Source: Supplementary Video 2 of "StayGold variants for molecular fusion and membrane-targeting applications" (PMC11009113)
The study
The authors engineer tandem-dimer and monomeric versions of the green fluorescent protein StayGold and try them as tags in live-cell imaging.

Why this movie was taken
It tests one tandem dimer, td5oxStayGold, as a tag on a protein at its natural, low level. Human HCT116 cells (clone #897) were genome-edited with CRISPR-Cas9 so that CAP-H, a subunit of condensin I (a complex that acts in chromosome assembly and segregation in mitosis), carries the tag at its C terminus. Cells were filmed after release from cell cycle arrest; no other treatment is stated. Green: CAP-H-td5oxStayGold (488 nm excitation). Red: DNA stained with the far-red live dye SiR-DNA (637 nm). Single panel, the two channels merged. Spinning-disk confocal; each image is a maximum projection of a stack with 1 µm steps over 13 µm, taken every 1 min for about 30 min. The printed clock is hours:minutes (00:00 to 00:29). No scale bar is visible; the file may repeat frames.

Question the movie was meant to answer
Where is CAP-H relative to the DNA in each cell, and does this change over time?

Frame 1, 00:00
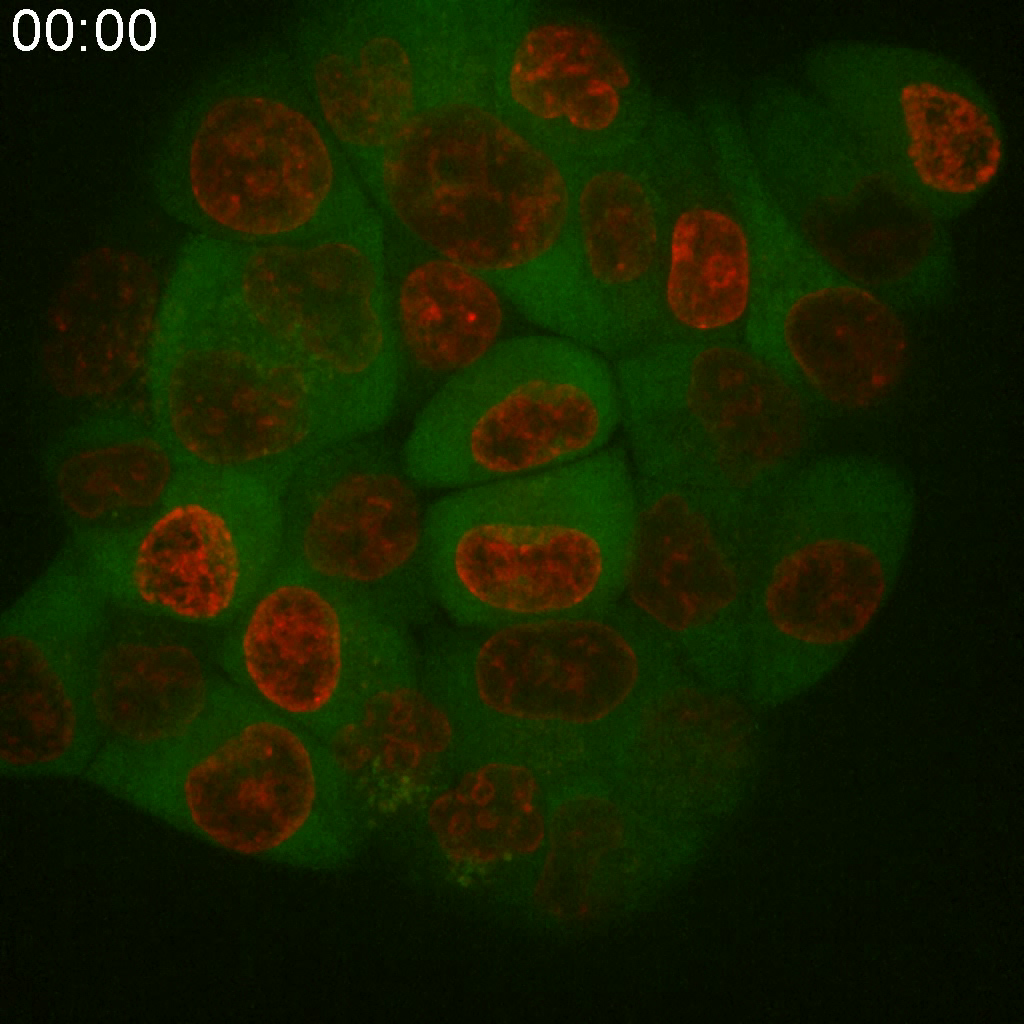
The cells in this HCT116 colony hold condensin I in the cytoplasm, on the far side of the nuclear envelope from its DNA substrate. CAP-H is the kleisin subunit that bridges the SMC2-SMC4 ATPase pair and recruits CAP-D2 and CAP-G; the assembled complex extrudes and compacts DNA loops. In HeLa cells, condensin II is nuclear and starts condensation in prophase, whereas the bulk of condensin I reaches chromosomes only after envelope breakdown [PMC6028534]. Because the tag sits on the endogenous gene, the movie can test when natural levels of CAP-H meet DNA.

At this moment no cell shows strong CAP-H on chromosomes. CAP-H fills the cytoplasm diffusely and nuclei stand out as CAP-H-poor; the faint signal over some probably comes from cytoplasm above or below, merged by projection. The cell at the colony's upper-right edge looks furthest advanced: its DNA is already thread-like, and its nucleus is less depleted of CAP-H than those of the other condensing cells, with faint lines following the DNA, so its envelope is possibly already leaking. The cell at the left of the colony has coarse, clumped DNA but a dark, CAP-H-poor nucleus, so it is probably in prophase behind a working barrier. The central pair have bright, mildly clumped DNA, possibly late G2 or early prophase, and share a high CAP-H level. Most other nuclei have smooth outlines and dispersed chromatin, as in interphase. The perinuclear puncta in some lower cells are possibly autofluorescent lysosomes.

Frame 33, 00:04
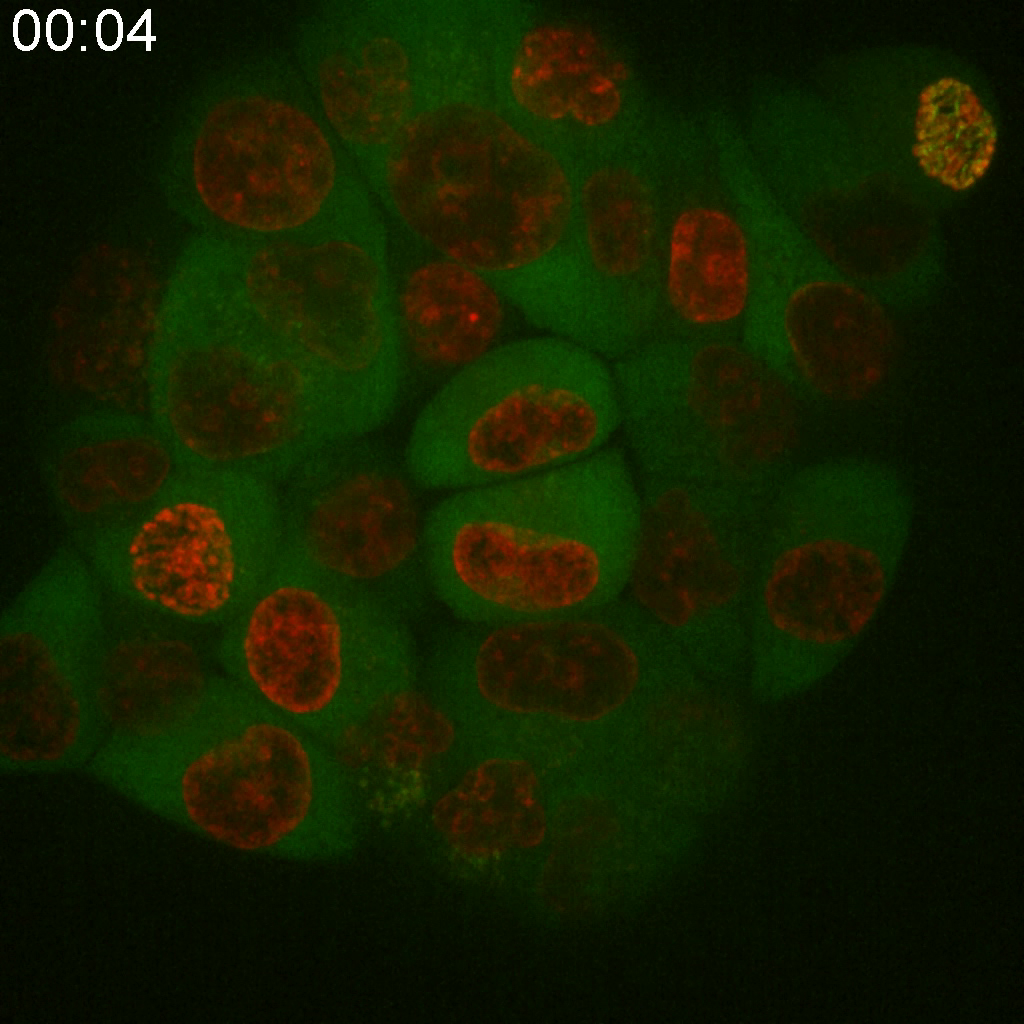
The cell at the colony's upper-right edge is loading condensin I onto its chromosomes, probably because its nuclear envelope has opened and given the cytoplasmic pool access to DNA. CAP-H over its DNA equals the cytoplasm by 00:01, follows distinct threads by 00:02 and is about two and a half times the cytoplasm by 00:04. The surrounding cytoplasm loses nearly a third of its signal as this happens, so existing complexes are moving onto DNA; in HeLa cells the total condensin I number stays constant through mitosis [PMC6028534]. The chromosome mass also becomes more compact, consistent with entry into prometaphase. Envelope rupture itself is inferred, since no envelope marker is present, and mitotic phosphorylation probably helps CAP-H bind.

The cell at the left of the colony resolves its DNA into sharper threads while its nucleus slowly fills with diffuse CAP-H: the deficit shrinks from about 0.6 to 0.8 of the cytoplasmic level with no CAP-H threads yet. Its barrier is probably leaking before it breaks down, as seen in other vertebrate cells, where cytoplasmic proteins enter during prophase while the lamina still looks intact [PMC8823707]. Condensation there starts before bulk condensin I arrives, perhaps through condensin II. The central pair still exclude CAP-H as firmly as at the start, so their barriers remain closed; four unchanged minutes do not tell slow prophase from interphase.

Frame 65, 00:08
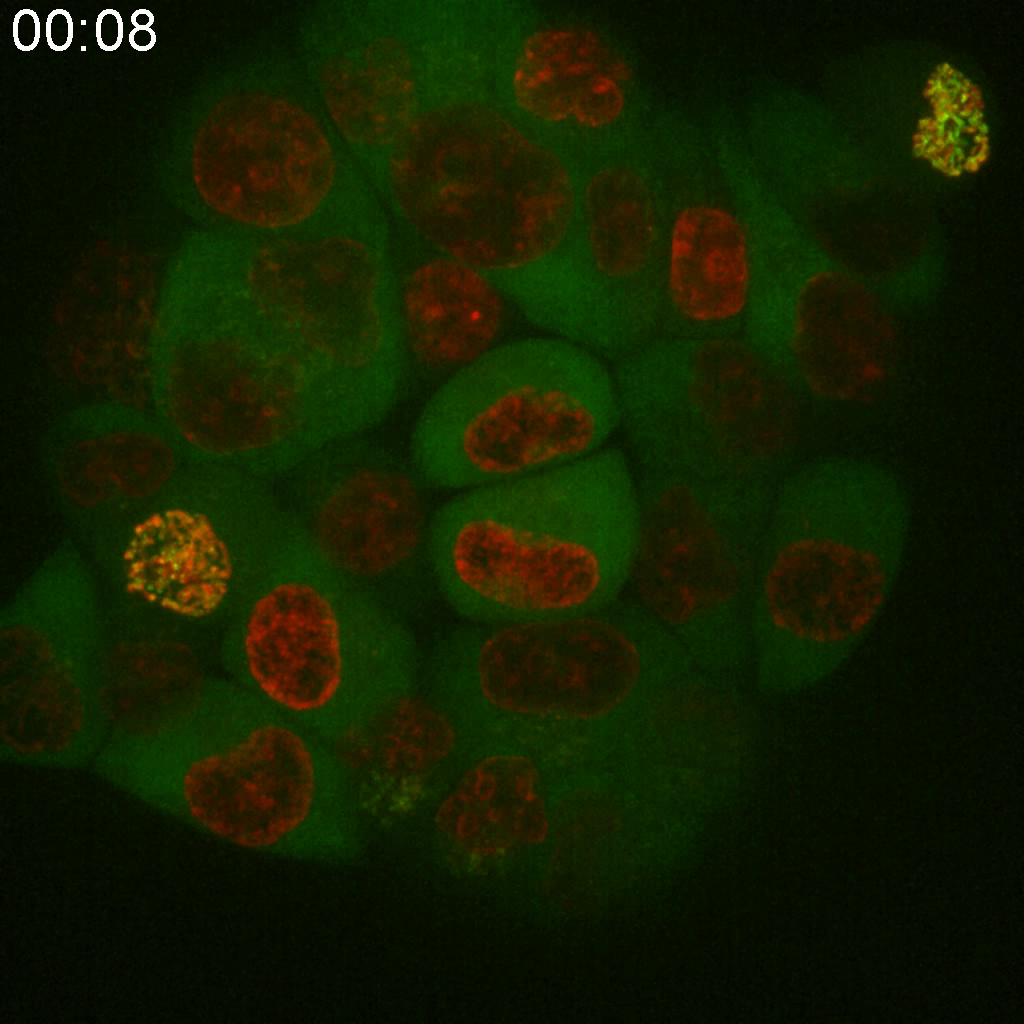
The left-hand cell now loads condensin I onto chromosomes that were already threads, supporting the late-prophase reading and repeating the order of condensation first, bulk CAP-H second. After the slow diffuse filling of the nucleus, CAP-H picks out first spots on the DNA at about 00:05 to 00:06 and strengthens through 00:08 into spots and short lines along the threads, to about twice the cytoplasmic level, while its cytoplasm dims. Loading within minutes again fits a pre-existing pool gaining access as the envelope opens. Most neighbouring nuclei still exclude CAP-H, so the trigger is each cell's own mitotic state.

The upper-right cell goes on enriching CAP-H, which now forms sharp, winding lines within the chromosomes, as expected if condensin I gathers along chromatid axes to anchor loops. Its cytoplasm has levelled off at roughly half its starting signal, while CAP-H on the DNA still rises. Its chromosome mass also becomes lobed, with a notch on the side facing the bulk of the cytoplasm. Spindle microtubules are probably rearranging the chromosomes in prometaphase, though no spindle marker shows this. The central pair still exclude CAP-H, but the upper one's DNA is becoming slightly coarser, so slow prophase behind an intact barrier remains possible.

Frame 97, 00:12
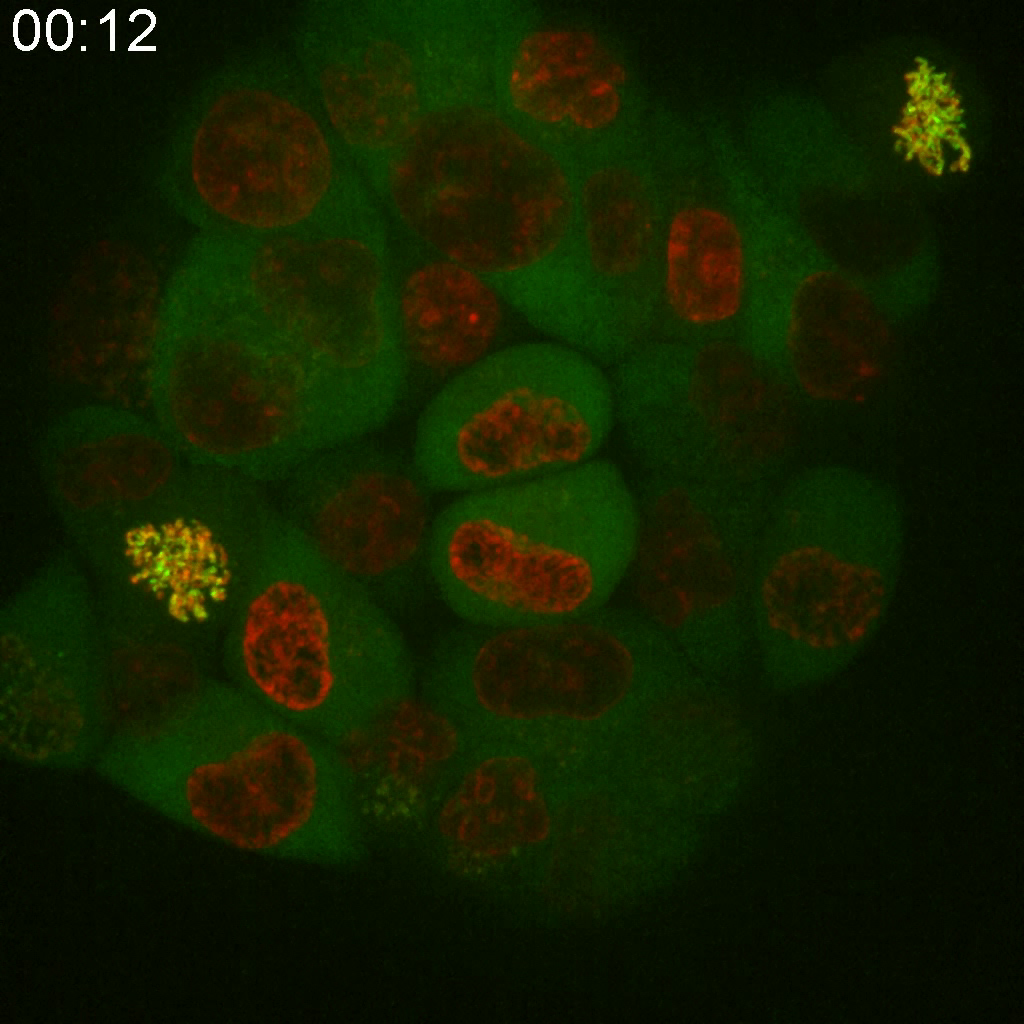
A third cell, at the colony's lower-left edge, begins to load condensin I: its nucleus fills diffusely from about 00:09, and by 00:12 CAP-H forms faint spots over the DNA at about the cytoplasmic level. Its envelope has probably become leaky and is now opening. Staggered entry fits cells released from arrest that reach mitosis at slightly different times.

The left-hand cell continues loading, and its CAP-H spots join into short, bright lines while its cytoplasm stays depleted. Its rounded chromosome mass becomes ragged at 00:11 to 00:12, with separate arms projecting. Chromosomes are probably no longer confined by the envelope and spindle forces are moving them. The upper-right cell is further along: its lobed mass narrows into an elongated band, about 1.7 times longer than wide, with protruding arms and CAP-H still along the chromosomes. That may be a prometaphase array seen from the side, possibly gathering toward a plate.

The barrier also weakens in the next cells. The right-hand cell's DNA breaks into clearer clumps and its nucleus starts to fill with diffuse CAP-H, without threads yet, so it is probably in late prophase. The upper central cell and the cell beside the left-hand one show the first slight filling with coarser DNA, and the lower central cell still excludes CAP-H.

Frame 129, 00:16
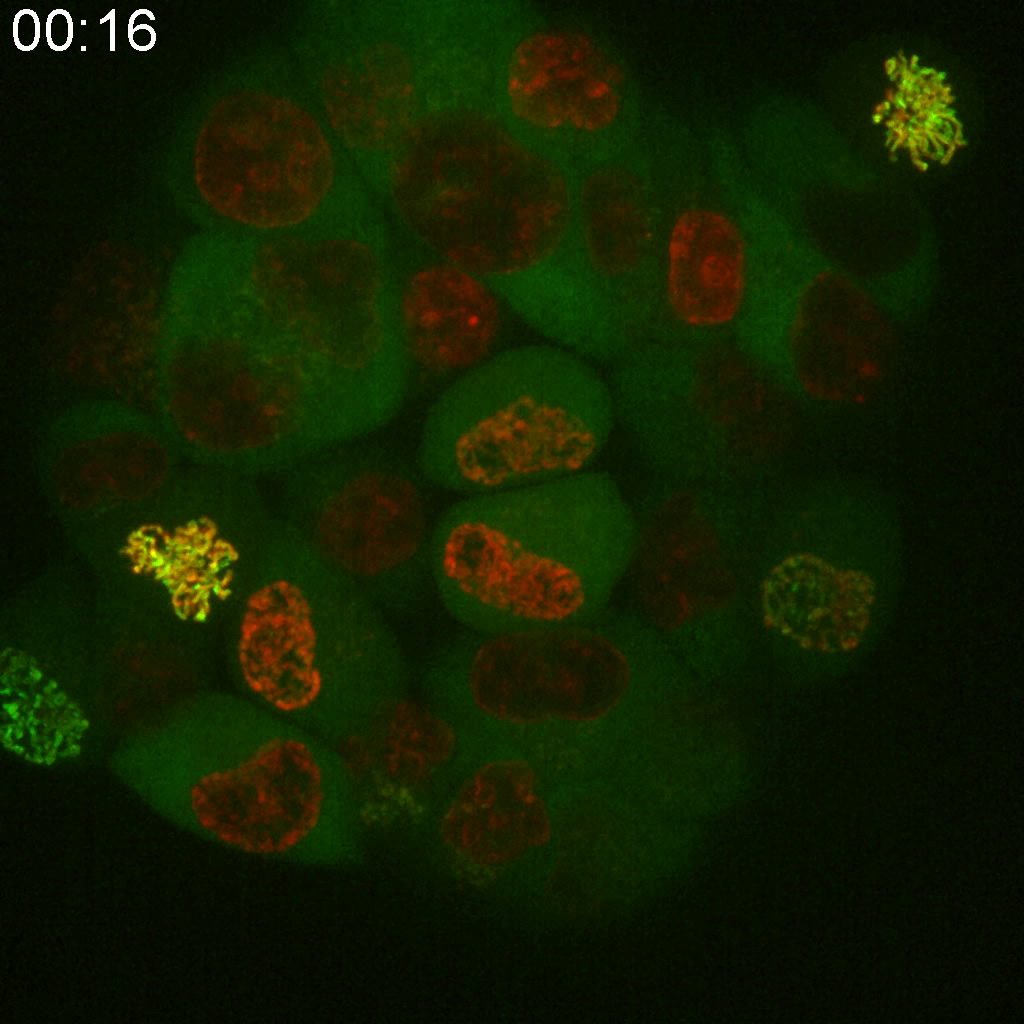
A wave of mitotic entry is now drawing condensin I onto DNA in several cells. In the lower-left edge cell, CAP-H builds from faint spots into a dense tangle of bright threads as its cytoplasm dims, again indicating redistribution of an existing pool. Its DNA dye is weak, so the CAP-H-to-DNA ratio should not be compared between cells. The right-hand cell follows from about 00:14, supporting its prophase reading. In the upper central cell and the cell beside the left-hand one, the nucleus fills diffusely from about 00:12 until it nearly matches the cytoplasm, and CAP-H spots then appear on the DNA at about 00:15 to 00:16 in both. The lower central cell lags by a few minutes: its nucleus is only starting to fill, without spots. Both central cells therefore leave prophase in turn, and in each cell leakage comes about three minutes before visible binding, so entry alone does not look like loading.

The left-hand cell's chromosomes gather into a lobed, notched mass, as the upper-right cell's did earlier. The upper-right band rounds and broadens into an array with radiating arms, while one looped chromosome lies off to the side facing the colony. This is probably still prometaphase, with the array perhaps turning on its spindle.

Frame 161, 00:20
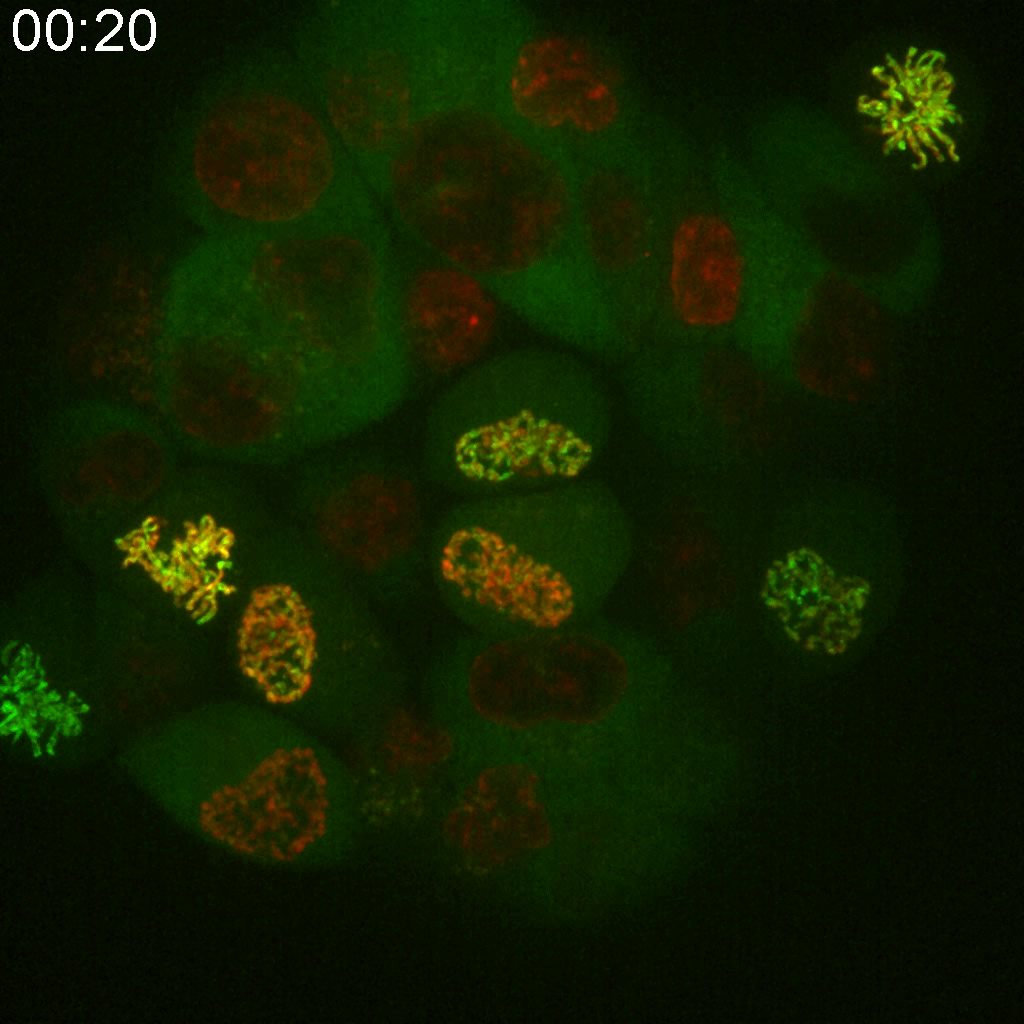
Condensin I loading spreads through the colony's prophase group. In the upper central cell, the CAP-H spots seen at 00:16 become dense short lines by 00:18 and more than twice the cytoplasmic level by 00:20, while its cytoplasm dims. The cell beside the left-hand one keeps pace. The lower central cell shows CAP-H threads from about 00:18, roughly two minutes behind its neighbour. These chromosomes still keep the outline of the former nucleus, so complexes probably enter and bind before the spindle disperses them. In the lower-left interior cell the DNA breaks into clumps and the nucleus fills diffusely from about 00:17 until it matches the cytoplasm at 00:20, with only faint spots, so its barrier is probably opening. SiR-DNA fades by about a quarter to a third in unloaded nuclei over this time while their CAP-H signal holds, which could exaggerate the ratio but not the new CAP-H lines or cytoplasmic depletion.

Cells that loaded earlier now reorganise their chromosomes. The lower-left edge cell's rounded mass becomes ragged with projecting arms, the left-hand mass opens into a deeply notched array, and the right-hand mass becomes notched. The upper-right chromosomes splay into a clearer, almost circular rosette, supporting prometaphase, probably viewed near the spindle axis. No cell has visibly begun anaphase.

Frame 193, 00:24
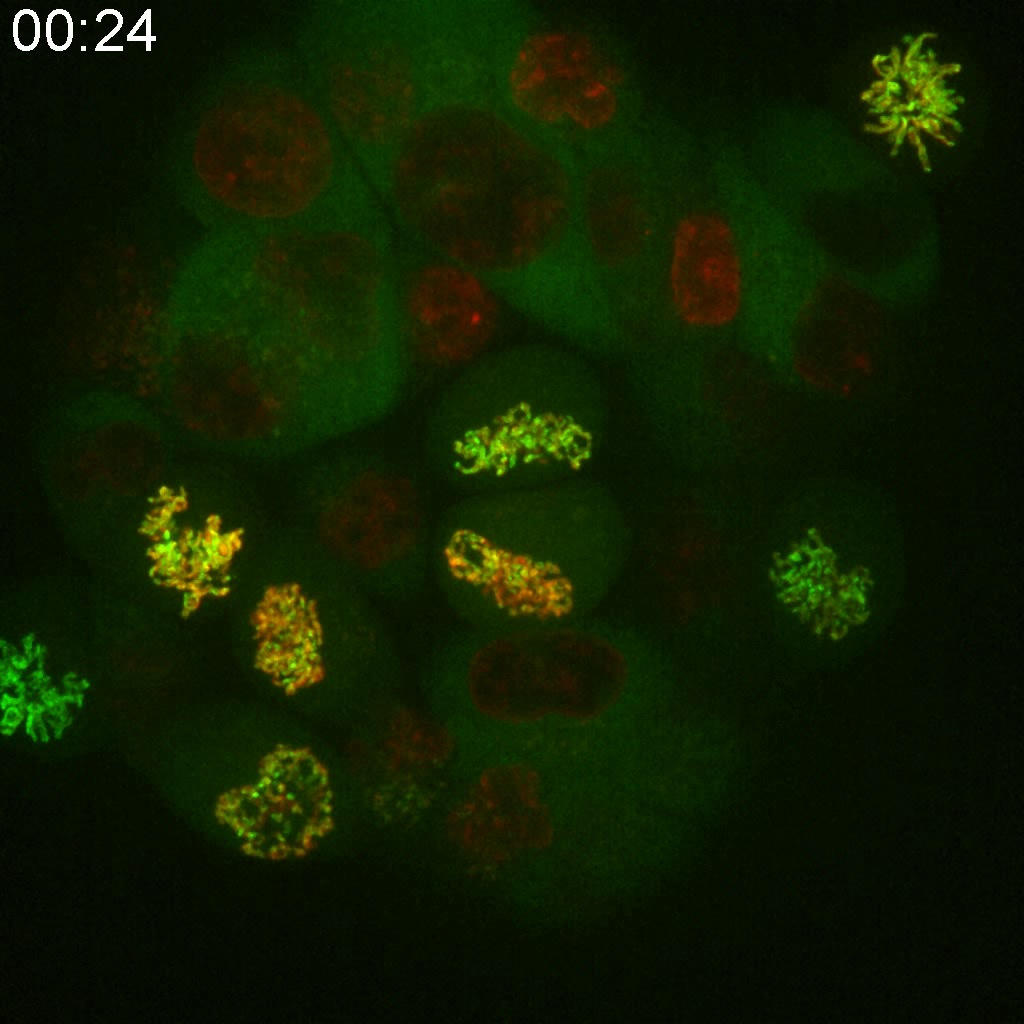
The lower-left interior cell now loads condensin I. CAP-H sharpens on its DNA into spots and short lines from about 00:21 and reaches nearly three times the cytoplasmic level by 00:24, while its cytoplasm dims to the level of its loaded neighbours. Many of its threads trace the rim of the still nucleus-shaped mass, probably because prophase chromosomes lie against the envelope and around nucleoli.

The neighbours that loaded just before it move to the next step. The cell beside the left-hand one loses its smooth oval outline, its chromosome mass becoming compact and ragged by 00:24, and the upper central cell's mass also narrows and roughens. The lower central cell still lags, gaining CAP-H as its mass narrows. The right-hand cell's notched mass shrinks and sends out short radiating arms. Spindle forces probably now act on chromosomes already carrying condensin I.

The upper-right cell draws the looped chromosome from its flank into the rosette by about 00:22, as expected of prometaphase congression. CAP-H stays along its arms more than 20 minutes after loading began, with no visible sister separation, probably because the spindle checkpoint is unsatisfied. Unloaded interphase-like nuclei still exclude CAP-H.

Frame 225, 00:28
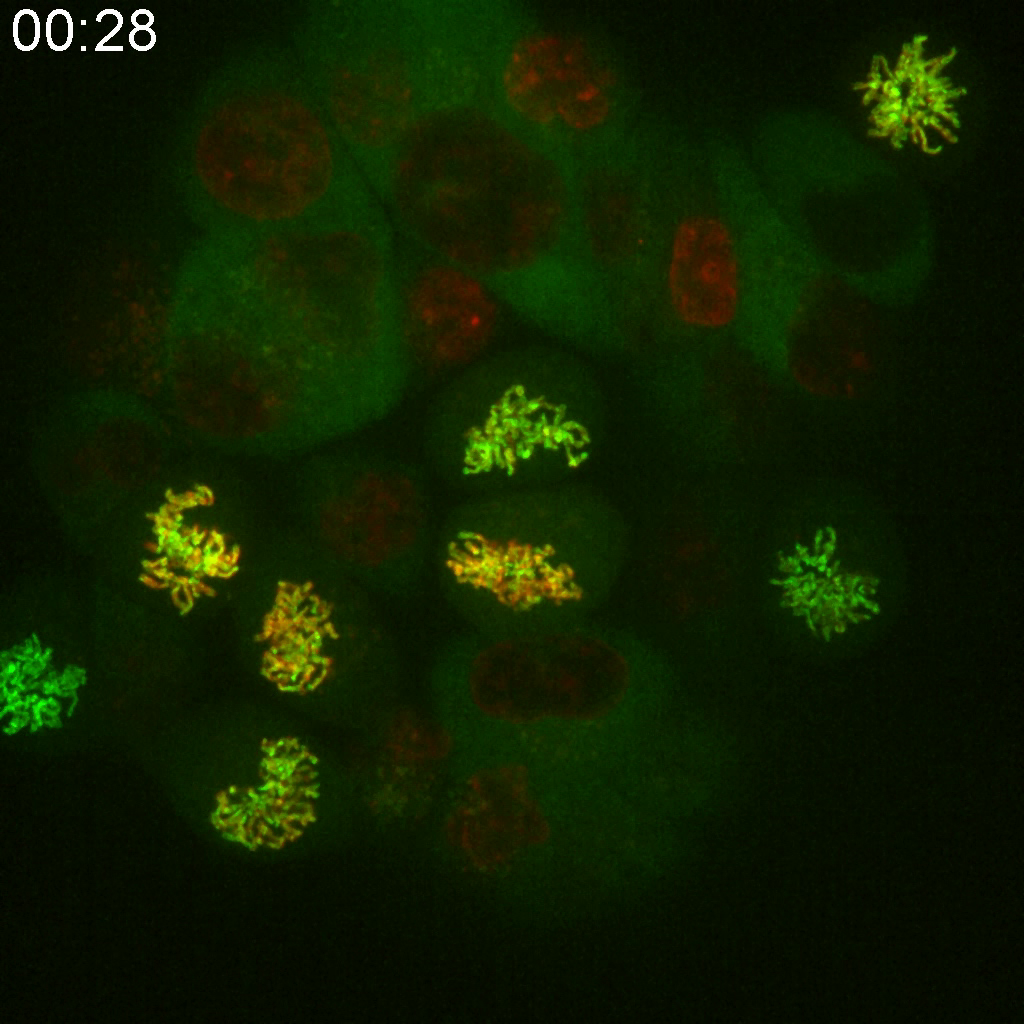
Spindle forces are now probably reshaping the chromosomes of the last cell to load condensin I, within minutes of CAP-H entry. In the lower-left interior cell, threads spread around the nuclear rim at 00:24 gather from about 00:26 into a compact crescent with a deepened notch. CAP-H changes from scattered spots to longer, more continuous lines, as expected if condensin I fills in along chromatid axes while the arms shorten and thicken. The notch is possibly where a spindle pole sits, but no spindle marker shows this.

The lower central cell catches up: its looped end closes, its outline turns ragged and CAP-H rises over the DNA. In the upper central cell the mass bows into an arch, and beside the left-hand cell individual arms come free. The right-hand cell's chromosomes splay into a rosette with radiating arms, about 12 minutes after it loaded, repeating the form the upper-right cell took earlier. CAP-H stays on the chromosomes throughout these movements.

No further nucleus clearly loads CAP-H. The upper-right rosette persists without visible sister separation, so the movie has so far followed CAP-H through prometaphase but not chromosome segregation.

